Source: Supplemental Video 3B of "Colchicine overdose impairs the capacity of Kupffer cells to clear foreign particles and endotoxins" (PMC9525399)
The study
The authors give mice colchicine, a drug that prevents microtubule formation, and use two-photon imaging of the intact liver in living, anaesthetised mice to study Kupffer cells, the resident macrophages of the liver, which sit on the blood side of the sinusoids (liver capillaries).

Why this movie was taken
It is a fast, high-resolution close-up of a colchicine-treated mouse, about 6 h after the drug; a separate movie shows a control mouse. Kupffer cells are red (fluorescent anti-F4/80 antibody injected intravenously before recording). Green-fluorescent 100 nm nanospheres are given through a tail vein catheter during recording; 0 min is before they are given. The paper does not say what the blue signal or the bright blue-white spots are in this movie. Single panel, 30 images per minute, printed clock from 0.0 to 10.1 min. Scale bar 20 µm.

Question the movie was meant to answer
What happens between Kupffer cells and nanoparticles carried in the blood of a colchicine-treated mouse, where on the cells, and over what time?

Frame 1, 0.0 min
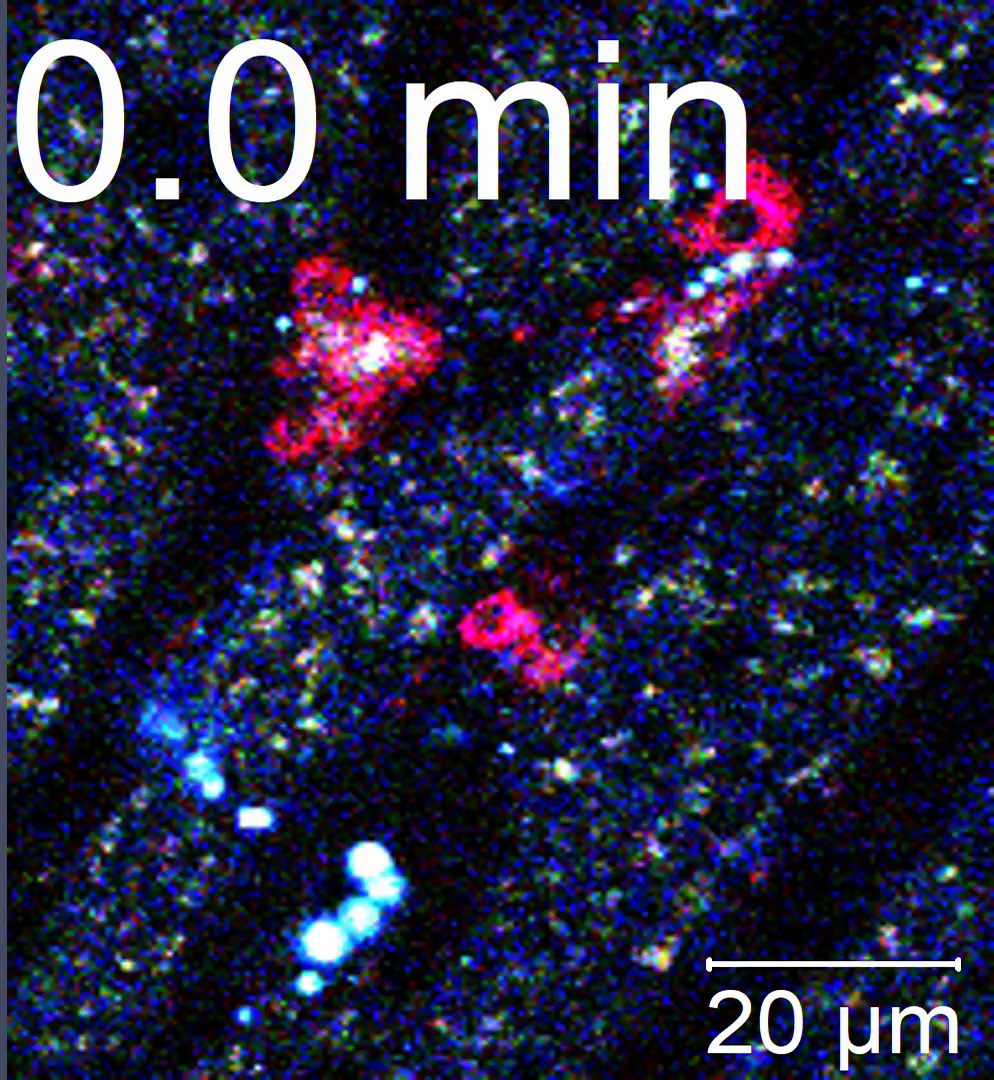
Kupffer cells are stationed in the sinusoids, the dark channels running between plates of hepatocytes, where they can sample passing blood. In healthy liver they catch circulating particles with scavenger and other receptors, internalise them using actin-driven membrane movements and coated pits, then carry the vesicles inward along microtubules to lysosomes. Colchicine blocks tubulin assembly, so about 6 h after dosing the test is whether these cells still capture 100 nm spheres, on which part of the surface, and whether the cargo moves inward.

Before the spheres arrive, anti-F4/80 picks out several Kupffer cell profiles: a broad, lobed one about 15 µm across, a ring-like one with an unlabelled centre, possibly its nucleus or a vacuole, an elongated one beside it, and a small one mid-field. They still carry F4/80 and have irregular outlines, but one frame cannot show whether colchicine altered their shape.

The broad and elongated cells already hold bright, multi-channel material, probably autofluorescent lysosomal content, which must not be counted later as captured spheres. The round bright bodies strung along sinusoid borders also predate injection; they may be vitamin A droplets in stellate cells. Specks across the hepatocyte plates are probably autofluorescent granules. The sinusoids show no clear nanosphere signal, so this is the baseline.

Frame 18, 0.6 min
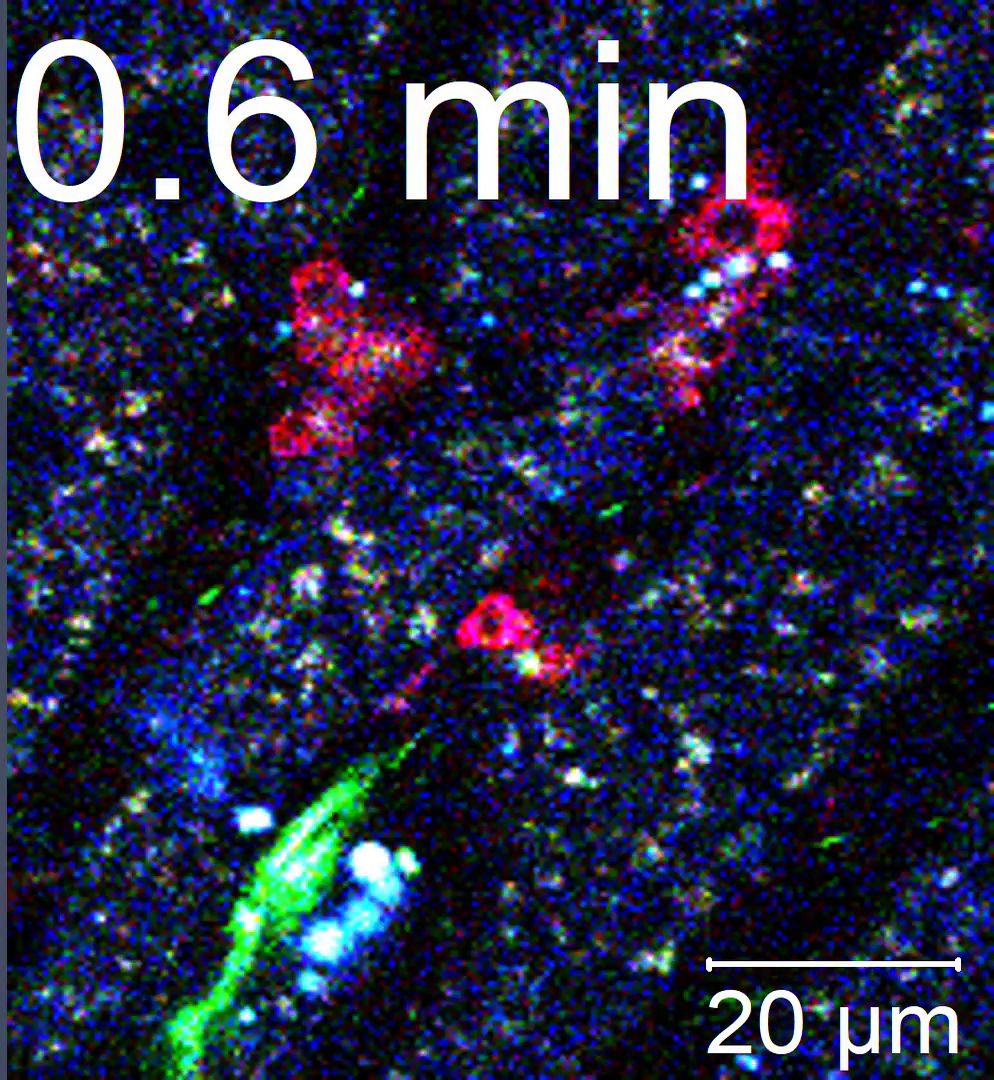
The nanospheres reach this part of the liver about half a minute into the recording. By 0.5 min, isolated specks and short streaks appear in the sinusoids, and a mass about 9 µm long passes near the chain of pale bodies. By 0.6 min, that sinusoid holds a strand more than 30 µm long and up to about 7 µm wide, drawn out along the vessel and streaked lengthwise. Its shape suggests spheres carried by flow, perhaps a concentrated part of the bolus threading between blood cells, although scanning a moving object can stretch it. It could also be an aggregate catching on the wall; whether it persists will distinguish these.

Capture by Kupffer cells is not yet established. The strand has no obvious F4/80-positive cell beneath it, although it tapers toward a thin F4/80-positive strip near the small cell. That cell's lower lobe has had a pale spot since 0.5 min, possibly first sphere contact, and a second new spot sits beside the chain, away from clear F4/80. The broad and elongated cells show no clear sphere accumulation; their pre-existing bright content dimmed at about 0.3 min, before obvious arrival, probably through a slight focus shift.

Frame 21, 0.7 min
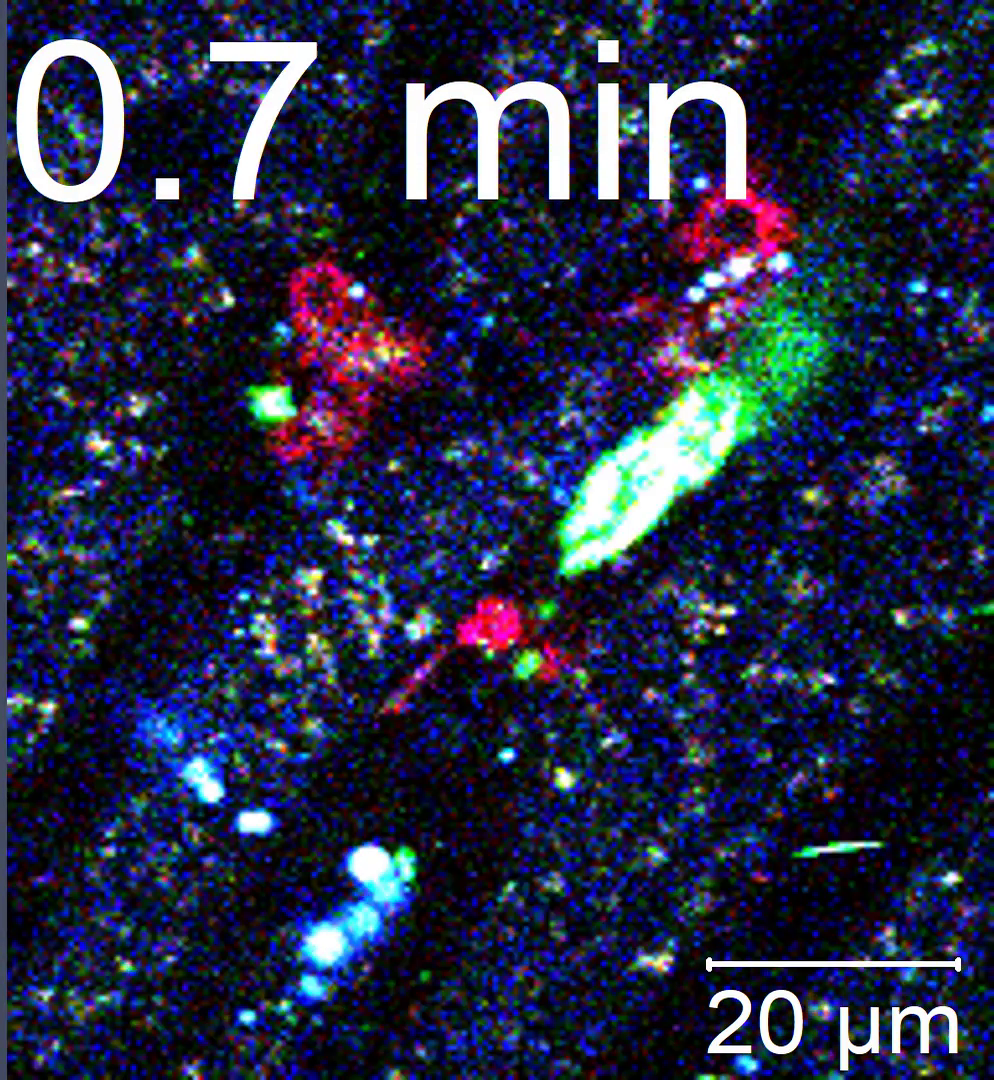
Kupffer cells now appear to be catching nanospheres at their margins while most of the label sweeps past. The earlier strand vanished within one 2 s frame, so it was carried by flow and had not stuck to the wall. Brief streaks then passed the small cell, and a saturated mass about 20 µm long now fills the sinusoid beside the elongated cell, with a dimmer part trailing upstream. It is probably another concentrated pulse or loose aggregate, and it should clear if it is not attached.

By contrast, a deposit about 3 µm across appeared abruptly in the notch between the broad cell's lobes and has held its place for about 4 s against the flow. A single 100 nm sphere would look much smaller, so this is probably a cluster. The small cell's lower-lobe spot also persists, strengthening the case for contact. A second lies at its opposite edge for two frames, too briefly to call it bound.

Receptor binding at the surface needs no microtubules, so early capture despite colchicine is plausible. These deposits sit at cell edges, and internalisation cannot yet be judged.

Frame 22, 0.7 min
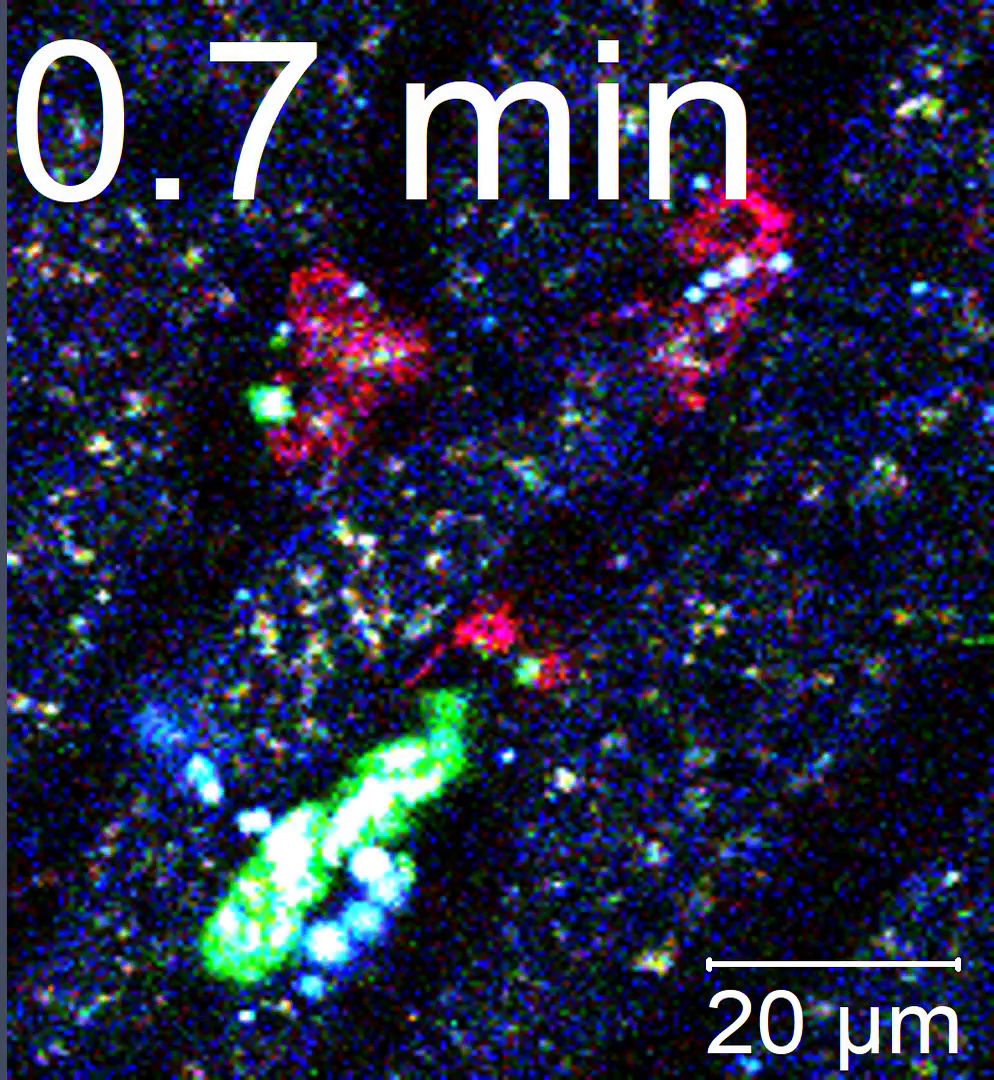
The blood is carrying the bulk of the spheres past the Kupffer cells while a few deposits stay behind, so capture is selective in place. The large mass has left the elongated cell's side, confirming that it was not attached there, and a similar one about 30 µm long now lies downstream, beyond the small cell. If it is the same mass, it travelled about 42 µm in one 2 s frame, roughly 20 µm/s, probably squeezed and reshaped by the narrow channel. A second pulse is also possible.

The deposit in the broad cell's notch and the spot on the small cell's lower lobe both held through the passage, which argues for firm adhesion. The spot at the small cell's opposite edge is gone, so it was passing or only weakly bound. The elongated cell retains no obvious spheres despite its close exposure. The small cell's thin process looks shorter and shifted, perhaps deflected by flow or partly out of focus. Inward movement of cargo is still not visible.

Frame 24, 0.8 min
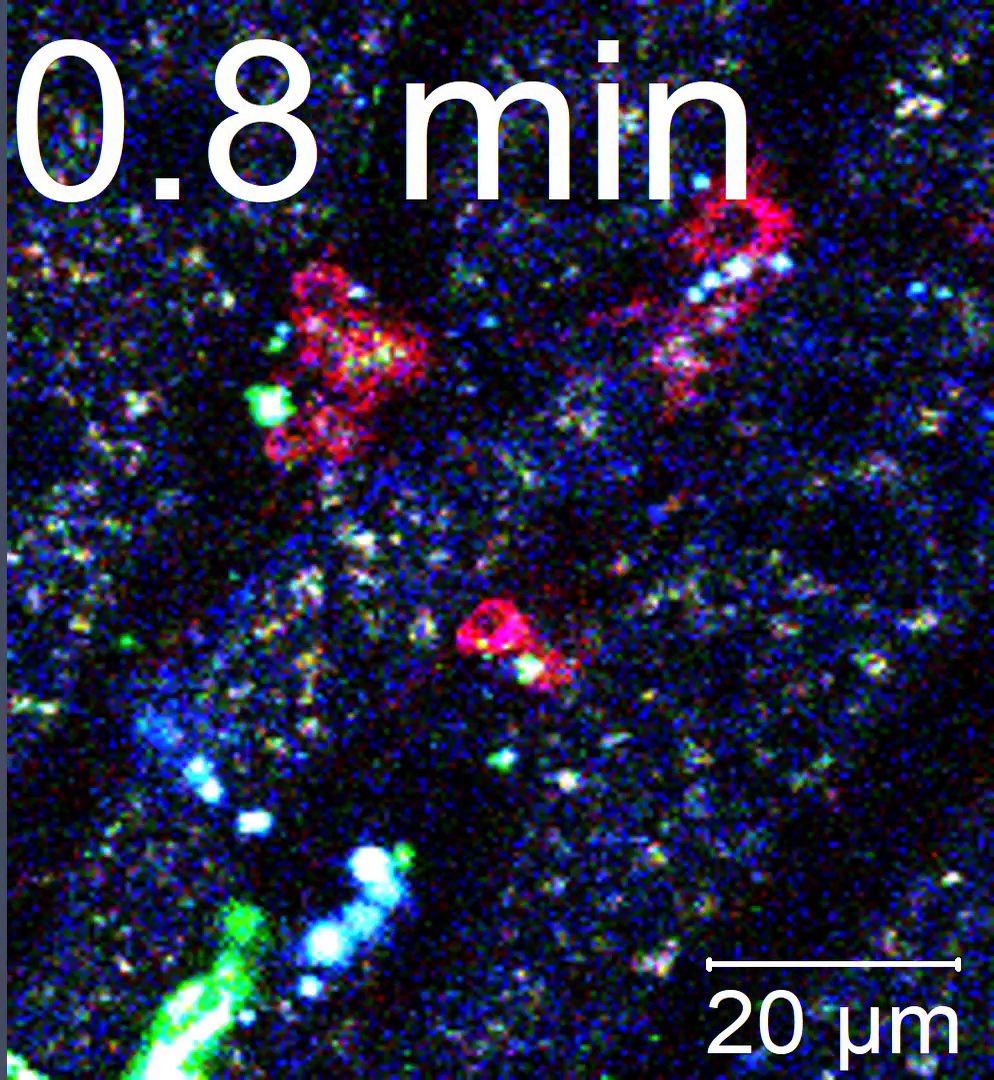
The blood flow is pushing the nanosphere mass out of this stretch of sinusoid as one cohesive body. Its trailing knob stays recognisable while it advances roughly 8 µm, then 15 µm, in successive 2 s steps. That is only 4–8 µm/s, well below the roughly 20 µm/s implied by its previous step if this is one mass, so it slowed sharply on entering this stretch. It is probably an aggregate, perhaps with blood cells or protein, squeezing along the wall. This weakens my concentrated-pulse reading, since free spheres should disperse.

The broad Kupffer cell keeps its notch deposit, and the small cell keeps the one on its lower lobe, so adhesion persists under colchicine without visible inward movement. A new speck has stayed for two frames beside a pale body near the small cell. The one on the chain, there since 0.5 min, was not swept off by the passing mass. Neither overlies clear F4/80, so endothelium or an out-of-plane Kupffer cell may hold them.

The small cell now looks hollow and its process has gone; a focus shift is likelier than retraction, because neighbouring texture changed too.

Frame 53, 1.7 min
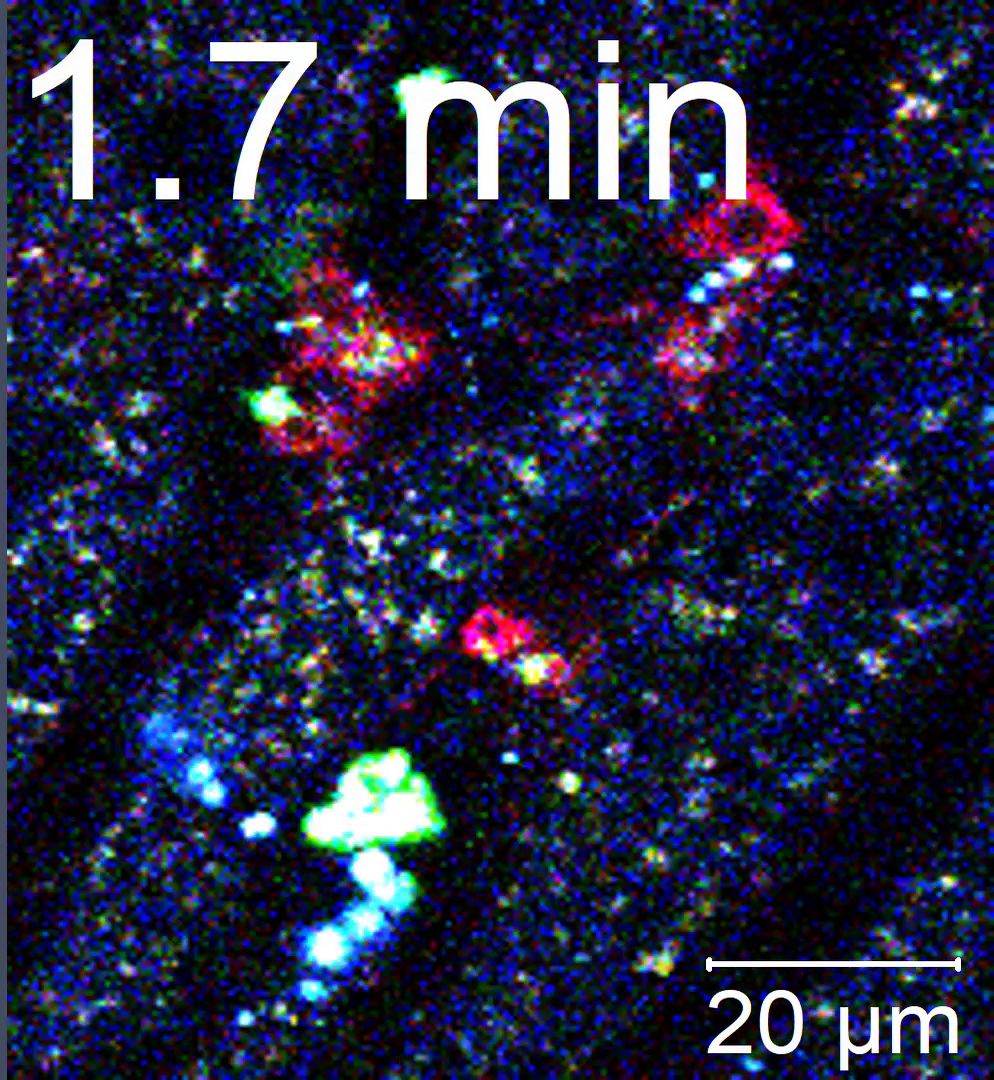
The Kupffer cells are holding their captured nanospheres through nearly a minute of blood flow, but show no clear inward transport. The broad cell's notch deposit is still 3–4 µm across at the margin, without growth. Its main lobe, however, gradually gains faint nanosphere-channel granules: in comparable dim views it is now about one and a half times as bright as just before arrival, while the elongated cell and hepatocyte granules are not. A few spheres have therefore probably bound to or entered the lobe.

The small cell's deposit remains on its lower lobe, and nanosphere signal also appears along the adjacent rim of its ring. Their closer overlap with F4/80 could mean early engulfment, but focus changes can alter it. The cell's thin process reappeared at 0.9 min, faded and returned, so its earlier loss was not retraction.

At 1.7 min the blood delivers a new aggregate. It lies across the small cell in one frame, about 12 by 9 µm, and 2 s later is about 15 µm downstream, lodged or passing beside the chain of pale bodies. Another mass appears upstream of the broad cell, so delivery is intermittent. The speck near the small cell did not persist; the one on the chain remains, fainter.

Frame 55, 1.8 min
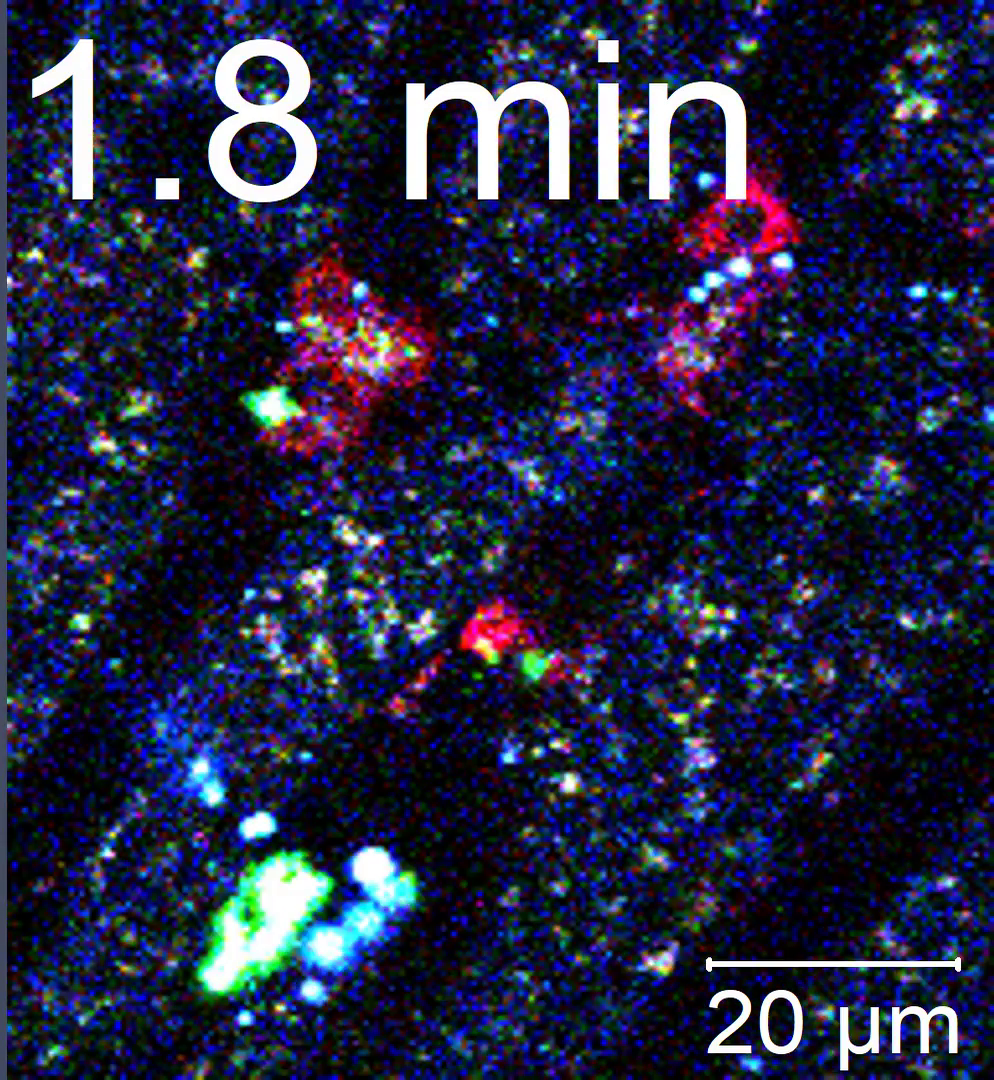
The blood is pushing the new nanosphere aggregate onward, so it was passing the chain of pale bodies and had not lodged there. It advances about 5 µm and then 8 µm in successive 2 s steps, as slow as the first mass. While moving, it turns and lengthens from a compact triangle to an oblong about 13 µm long, slipping alongside the chain without spreading out. This supports a cohesive, deformable clump, probably spheres stuck to each other or to blood cells or protein, squeezing through a narrow channel. The chain stays put, as expected of material in or behind the vessel wall, such as stellate-cell droplets.

The mass upstream of the broad Kupffer cell has gone, while that cell's marginal deposit holds. The small cell's deposit also keeps its place, but the F4/80 overlapping it has faded. That weakens my suggestion of early engulfment: surface attachment viewed through a shifting focus is enough. Neither deposit has visibly moved inward.

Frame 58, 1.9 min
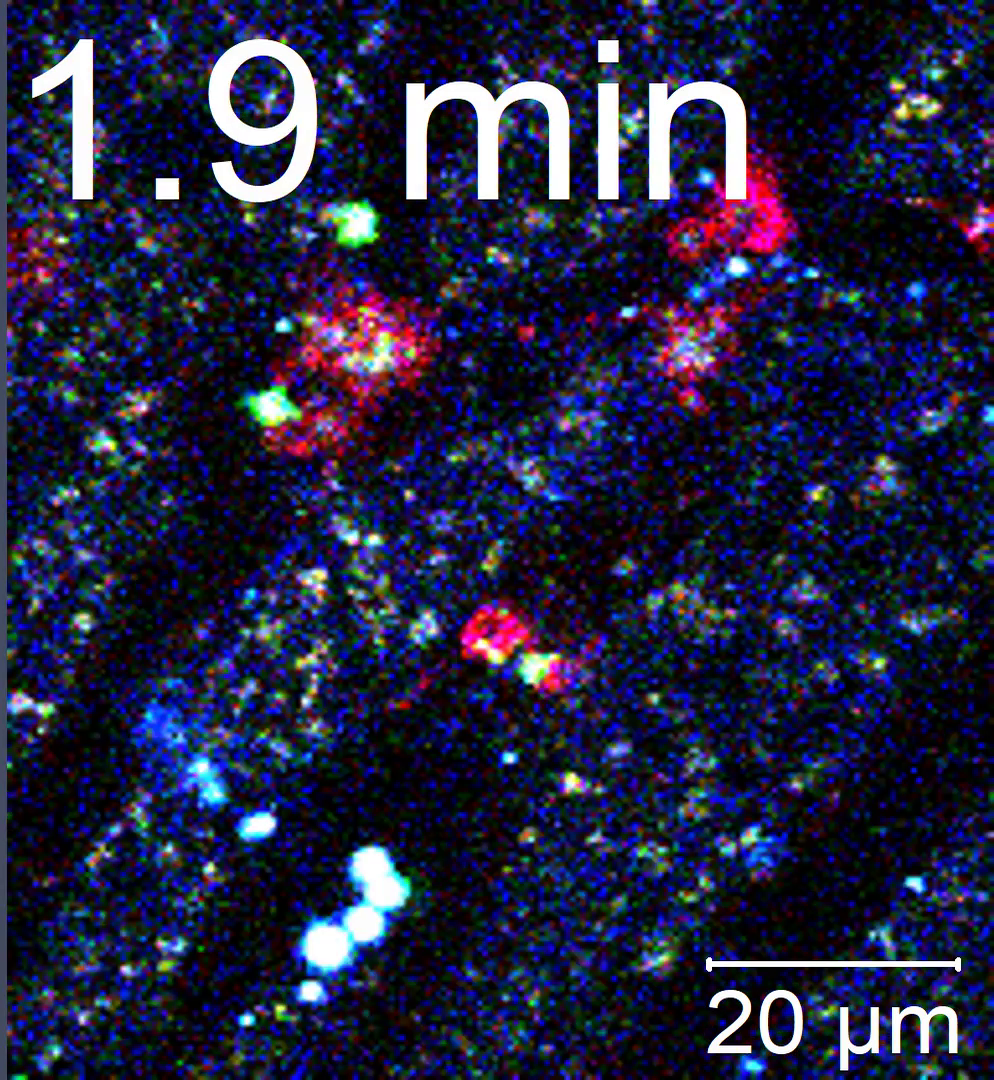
The blood carries the second aggregate out of this stretch in uneven steps, about 8 µm and then 3 µm in successive 2 s intervals, before it disappears in the next. That stop-and-go passage fits a soft clump catching briefly on the walls or on blood cells, and it leaves no obvious nanosphere trail behind.

The broad Kupffer cell still holds its notch deposit, unchanged in size and place. A second compact clump, about 4 µm across, has appeared just beyond that cell's opposite lobe. It is seen in only one frame and is not clearly touching F4/80, so it may be passing or newly caught.

The small cell's deposit has brightened over several frames and now sits between its main body and a flanking F4/80-positive patch. This could be added spheres or membrane closing around them, but a focus shift has also altered the neighbouring cells and brightened the chain, so engulfment remains unproven. No inward movement is visible.

